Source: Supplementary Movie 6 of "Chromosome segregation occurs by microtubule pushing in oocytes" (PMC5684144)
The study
The authors use live imaging, electron tomography, laser ablation and genetic perturbation in fertilized C. elegans oocytes to ask which parts of the spindle move chromosomes in female meiosis.

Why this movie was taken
It tests the motor dynein, using a fast-acting temperature-sensitive, partial loss-of-function mutant of its heavy chain, dhc-1(or195ts) (16°C permissive, 26°C restrictive). Four panels, top to bottom: control at 26°C; dhc-1(or195ts) at 16°C; dhc-1(or195ts) at 26°C; dhc-1(or195ts) at 26°C with RNAi against aspm-1 and lin-5 (spindle pole proteins). GFP::β-tubulin (green) marks microtubules; mCherry::H2B (magenta) marks chromosomes. Each frame is a maximum projection of 4 z-sections, every 20 s, from 0 to 400 s on the printed clock; time 0 is anaphase I onset. Scale bar (top right) 5 µm. The bottom panel is black in the last frame, presumably because its recording is shorter.

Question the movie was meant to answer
How do the spindle and chromosomes behave during anaphase I in each condition, and do the conditions differ?

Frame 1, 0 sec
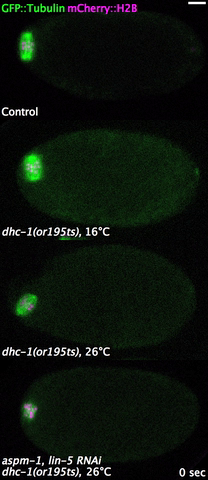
Each panel is a fertilized oocyte carrying out female meiosis I at one end of the cell, where half of the homologous chromosomes will later be discarded in a polar body. The spindle has no centrosomes. Microtubules assemble around six bivalents, and motors and pole proteins organize them into a bipolar array. From other work, dynein acts with LIN-5 and ASPM-1 to focus the poles and rotate the spindle until its axis is perpendicular to the cortex [PMC8963883]. Whether dynein also moves chromosomes in anaphase, for example by pulling them poleward, is the question here. The alternative is that microtubules between the separating chromosomes push them apart.

At anaphase onset, the control and the 16°C mutant have compact, tubulin-rich spindles with H2B clustered near the middle. The control spindle, almost 9 µm long, still lies along the cortex, so it has probably not yet rotated. The 26°C mutant has a slightly shorter, oblique spindle whose H2B spots are no more spread out than in the 16°C mutant, so reduced dynein activity has not visibly scattered the chromosomes; the tilt could be a defect or an ordinary difference in viewing angle. With ASPM-1 and LIN-5 also depleted, weaker tubulin surrounds clumped chromosomes with no recognizable poles, so spindle organization is disrupted before segregation starts. Because the allele is a partial loss of function, some dynein activity may remain.

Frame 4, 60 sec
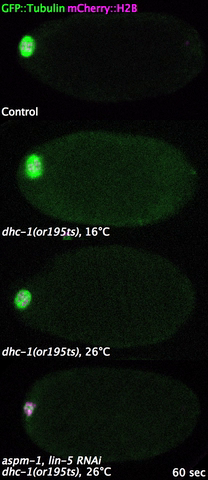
The spindles shorten before the chromosomes have clearly separated. The control spindle contracts from about 9 to 6 µm along its long axis, becoming a compact oval with dense tubulin around the H2B. It still lies roughly along the cortex. The 16°C mutant shortens less, from about 8 to 7 µm, perhaps because cooler oocytes progress more slowly. In other work, shortening follows APC/C activation; tomography argues against inward sliding as the cause and favours a shift toward more numerous, shorter microtubules [PMC8225387].

The 26°C mutant also shortens, from about 7 to 5.5 µm, and rounds up, so this step seems not to require full dynein activity, although residual motor may suffice. By 40–60 s a bright tubulin streak runs between its H2B spots, parallel to the spindle's long axis. The control and 16°C spindles show similar lengthwise streaks, so these are probably the lateral microtubule bundles known to run alongside chromosomes in this oocyte [PMC4481507]. Two chromosome sets cannot yet be resolved.

With ASPM-1 and LIN-5 also depleted, the chromosomes draw into a tighter clump near the cortex and lose about half of their surrounding tubulin, still with no poles. No separation is visible there yet.

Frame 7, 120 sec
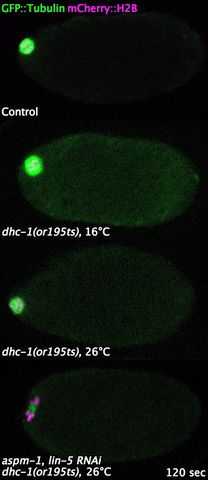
The chromosomes in the dynein, ASPM-1 and LIN-5 triple perturbation now separate, although no spindle poles are visible. Their clump stretches, then splits between 80 and 100 s into two irregular H2B masses, roughly 5 µm apart by 120 s. Tubulin lies between the masses rather than around their outer sides, as expected if microtubules in the gap assemble or slide to push them apart. This argues against a strict need for focused poles or full dynein activity, though residual dynein could contribute. The masses separate roughly along the cortex, perhaps because no organized spindle rotated.

The control starts to part its homologs while its spindle is still compacting. By 120 s its H2B forms two parallel bands under 2 µm apart, on an axis tilted from that of the 0–60 s spindle, so the division axis has probably turned while the spindle was round. Tubulin still covers the outer sides of both bands, so this first step could be driven from the poles, from between the sets, or both.

The two dhc-1 mutants have no clear gap yet. The 16°C mutant becomes nearly round with H2B inside a dense tubulin shell. The 26°C mutant also rounds up, loses tubulin at its rim and settles closer to the cell's end.

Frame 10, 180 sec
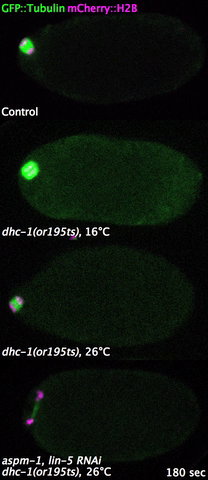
Reduced dynein activity does not prevent homolog separation, and delays it at most slightly. The control sets are about 3 µm apart by 180 s. The 26°C mutant's sets resolve later, between 140 and 160 s, and are about 2.6 µm apart, some 20 s behind; with one oocyte each, that could be ordinary variation. Tubulin fills the gap between sets, and from 160 s little remains on the control's outer faces, so microtubules there are poorly placed to pull poleward. Pushing from between the sets is the likelier drive from this point, though the images alone cannot prove it. The 16°C mutant lags, with two parallel chromosome bands just resolving, probably because it is cooler.

In both the control and the 26°C mutant the division axis is now oblique, pointing more across the local cortex than along it. That is consistent with rotation, and gives no sign yet of a difference.

In the triple perturbation, the masses move from about 5 to 8 µm apart, still along the cortex and more than twice as fast as the control sets. The tubulin linking them narrows and lengthens, as expected if overlapping microtubules slide apart, perhaps with growth. The masses also become more compact. The cortex beside the link starts to dent inward, possibly an early polar body contraction.

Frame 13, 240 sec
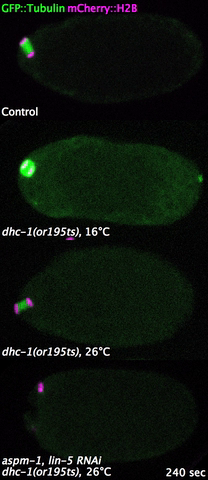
Anaphase B-like elongation is now under way, and reduced dynein activity does not visibly slow it. The homolog sets move from about 3 to 4.4 µm apart in the control and from 2.6 to 4 µm in the 26°C mutant, about 1.4 µm per minute in both, as a dense tubulin block lengthens between them. Their outer faces stay nearly bare of tubulin, again favouring pushing from within, probably by sliding and growth.

The 26°C mutant spindle also swings toward the cell's long axis, placing one set at the tip. Residual dynein, or the constraint of elongating in a narrow end, could turn it.

The triple-perturbed masses keep separating at nearly 4 µm per minute, from about 8 to 12 µm. Between them the cortex folds inward, about 3 µm deep by 220 s, next to the tubulin link. This is probably a polar body furrow drawn in toward the misplaced midzone; in other work, spindles that fail to reach the cortex likewise induce deep furrows that ingress toward them [PMC7571700]. The link thins and disappears and one mass fades, so disassembly, disruption by the furrow and drift out of focus are all possible. Continued separation cannot confidently be credited to the link once it is lost.

The cooler 16°C mutant still lags: its H2B bands are clearer but remain embedded in rounded, dense tubulin.

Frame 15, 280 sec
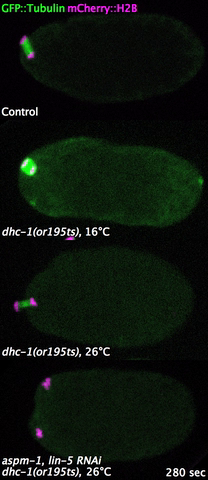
Anaphase B-like elongation continues, and the 26°C mutant has now caught up with the control: the homolog sets reach about 4.8 µm apart in both as the midzone tubulin lengthens and narrows. This fits antiparallel microtubules sliding apart, and reduced dynein activity leaves no visible deficit. In the 26°C mutant, the spindle now points almost straight across the cortex, and as the cell's tapered end rounds up, the outer set is left beyond the main cytoplasmic outline, probably in a forming polar body.

The 16°C mutant enters the same sequence later. Its H2B sets, nearly 3 µm apart, move to the outer edges of the tubulin mass, so tubulin becomes concentrated between them.

In the triple perturbation, the furrow between the masses is still deep at 260 s but nearly gone at 280 s, so this apparent polar body contraction relaxes without enclosing a chromosome set. The faded mass returns brightly after nearly vanishing at 260 s, so the fading was mostly loss of focus. The masses are now over 14 µm apart and irregular, with no distinct tubulin link. They have kept nearly the same speed since the link was lost, so cortical or cytoplasmic movement, including the furrowing itself, may be carrying them further.

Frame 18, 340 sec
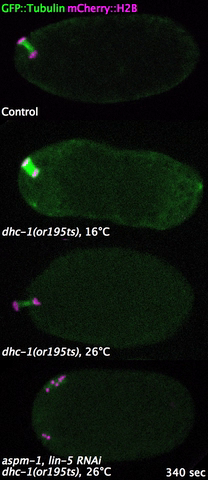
Microtubules between the homologs probably keep driving late anaphase, and reduced dynein activity still does not visibly impair it. The control sets are just over 5 µm apart and the 26°C mutant's about 6 µm, while the midzone tubulin thins in both. This fits sliding with shrinking overlap, and probably some disassembly. The control axis turns late, between 320 and 340 s, moving its inner set deeper into the cytoplasm as the cortex notches beside its midzone; the mutant's outer set stays beyond the main cell outline. The 16°C mutant's dense midzone elongates into a block as its sets move from about 3 to 4 µm apart, repeating the same sequence later.

In the triple perturbation, the segregated sets lose cohesion as groups. One spreads along the cortex into about five H2B bodies with faint tubulin among them, while the other shrinks to two small spots, probably partly through focus loss. Without a focused pole or midzone, little may hold each set together; the tubulin could be residual or new assembly. The last trace of the furrow between the sets rounds out by 300 s. Both sets, more than 15 µm apart, still lie within the oocyte outline, so nothing visible has been discarded.

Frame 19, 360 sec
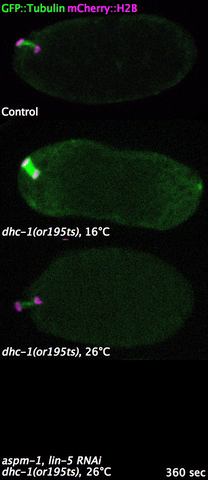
Elongation is levelling off in the control and the 26°C mutant, so midzone pushing has probably slowed. The control sets remain about 5.5 µm apart, but the tubulin between them, already slightly curved at 340 s, is now a thin bowed arc. Its inner set swings further toward the cell's long axis, while the outer set stays at the cell margin, next to a notch in the cortex. A bent midzone could be a flexible bundle buckling as it pushes, or one bent by cytoplasmic movement or by the contracting cortex. In other work, control spindles elongate straight, and the bending of spindles short of midzone crosslinkers depends on myosin [PMC10775986], which makes cortical contraction a reasonable guess here.

The 26°C mutant sets stay just under 6 µm apart, slightly closer than before, a change small enough to be tilt. Their midzone tubulin remains faint and fairly straight, so reduced dynein activity has not kept segregation from reaching at least the control distance. The cooler 16°C mutant is still elongating, with a dense midzone and sets that have moved from 4 to about 4.4 µm apart.

The triple-perturbation recording has ended, leaving the fate of its scattered chromosomes unknown.

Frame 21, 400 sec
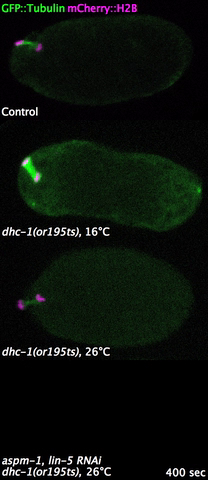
The 16°C mutant is now in its main elongation phase, while the two 26°C oocytes are close to finishing theirs. Its homolog sets move from about 4.4 to 5.5 µm apart, and the dense tubulin block between them lengthens and narrows steadily, as expected if midzone microtubules slide apart with shrinking overlap. From 280 to 400 s they separate at about 1.3 µm per minute, as fast as the control did earlier. Its lag therefore lies in a later start, probably from slower progression in the cold, rather than in weaker segregation.

The control's sets move slightly further apart, to almost 6 µm, and its midzone keeps about the same gentle bow. A bundle buckling under its own pushing should bend more as it lengthens, so a bend imposed by the cortex or cytoplasm is now likelier. The 26°C mutant's sets hold at just under 6 µm, with faint tubulin still linking them.

Full dynein activity therefore seems dispensable for separation, and the triple perturbation extends this to oocytes without recognizable poles, though residual motor remains possible. Other work reports lagging chromosomes after stronger dynein depletion [PMC8963883]; none is visible here. The triple perturbation's scattered sets suggest that spindle organization matters more for orderly segregation. Polar body completion is not shown.

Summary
A C. elegans oocyte segregates homologs on a spindle without centrosomes, placed at one end of the cell so that one set can be discarded. The control and both dhc-1 mutant spindles first shorten and become nearly round by about 120 s. Two homolog sets resolve by 120–140 s in the control and by 140–160 s in the 26°C mutant. In both they reach 4–4.4 µm apart by 240 s and 5–6 µm by 340 s, while tubulin between them lengthens and thins. Their outer faces, still covered at 120 s, become nearly bare after about 160 s, so sliding or growth of midzone microtubules probably pushes the sets apart from then on. The 16°C mutant follows the same sequence later but at a similar speed, reaching 5.5 µm by 400 s. With ASPM-1 and LIN-5 also depleted, a clump of chromosomes without visible poles splits at 80–100 s, with tubulin in the gap. A furrow about 3 µm deep forms between the masses at 220–260 s and then relaxes. The masses pass 14 µm apart by 280 s, after their link has disappeared, then scatter along the cortex by 340 s.

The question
The movie answers this partly. Reduced dynein activity does not stop separation: the 26°C mutant starts some 20 s behind the control, elongates at the same rate (180–240 s) and has caught up by 260–280 s. Both also end with the spindle pointing across the cortex. The conditions differ in organization: the triple perturbation lacks poles, separates early (100–120 s), furrows without enclosing a set (220–280 s) and loses orderly sets (300–340 s). Tubulin between the sets, with little outside, supports pushing from within during later separation, but no force is tested and the first step is ambiguous. Limits are one oocyte per condition, a partial loss-of-function allele, unmeasured RNAi depletion and no 16°C wild-type control. The triple recording also ends early.

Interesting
First, the triple-perturbed chromosomes separate at 3.5–4 µm per minute, more than twice the control rate, and do not slow when their tubulin link is lost by 240 s. Poles may normally restrain separation, or the furrowing cortex may carry loose chromosomes. In another movie of this study, aspm-1 and lin-5 RNAi without the dynein mutation also separates chromosomes unusually far, about 11 µm by 400 s, so loss of these pole proteins may be enough. I am confident of the distance, but not of the cause. Tracking cortical granules or myosin would test this.

Second, a small tubulin focus lies at the end opposite the spindle in the 16°C mutant (0–400 s). It creeps about 5 µm along the rim and brightens at 240 s. It could mark the sperm centrosome; sperm centrioles are kept silent during meiosis in other work [PMC11288632]. Confidence is low, since no H2B spot accompanies it and it might lie outside the oocyte. A centriole marker and sperm DNA label would test this.

Third, the 16°C oocyte develops a waist from about 200 s, deepening until 400 s. Global cortical contraction around polar body formation could cause it, or pressure from neighbouring tissue. Confidence in the shape change is high, in its cause low. Imaging myosin, or repeating with wild-type oocytes at 16°C, would test this.

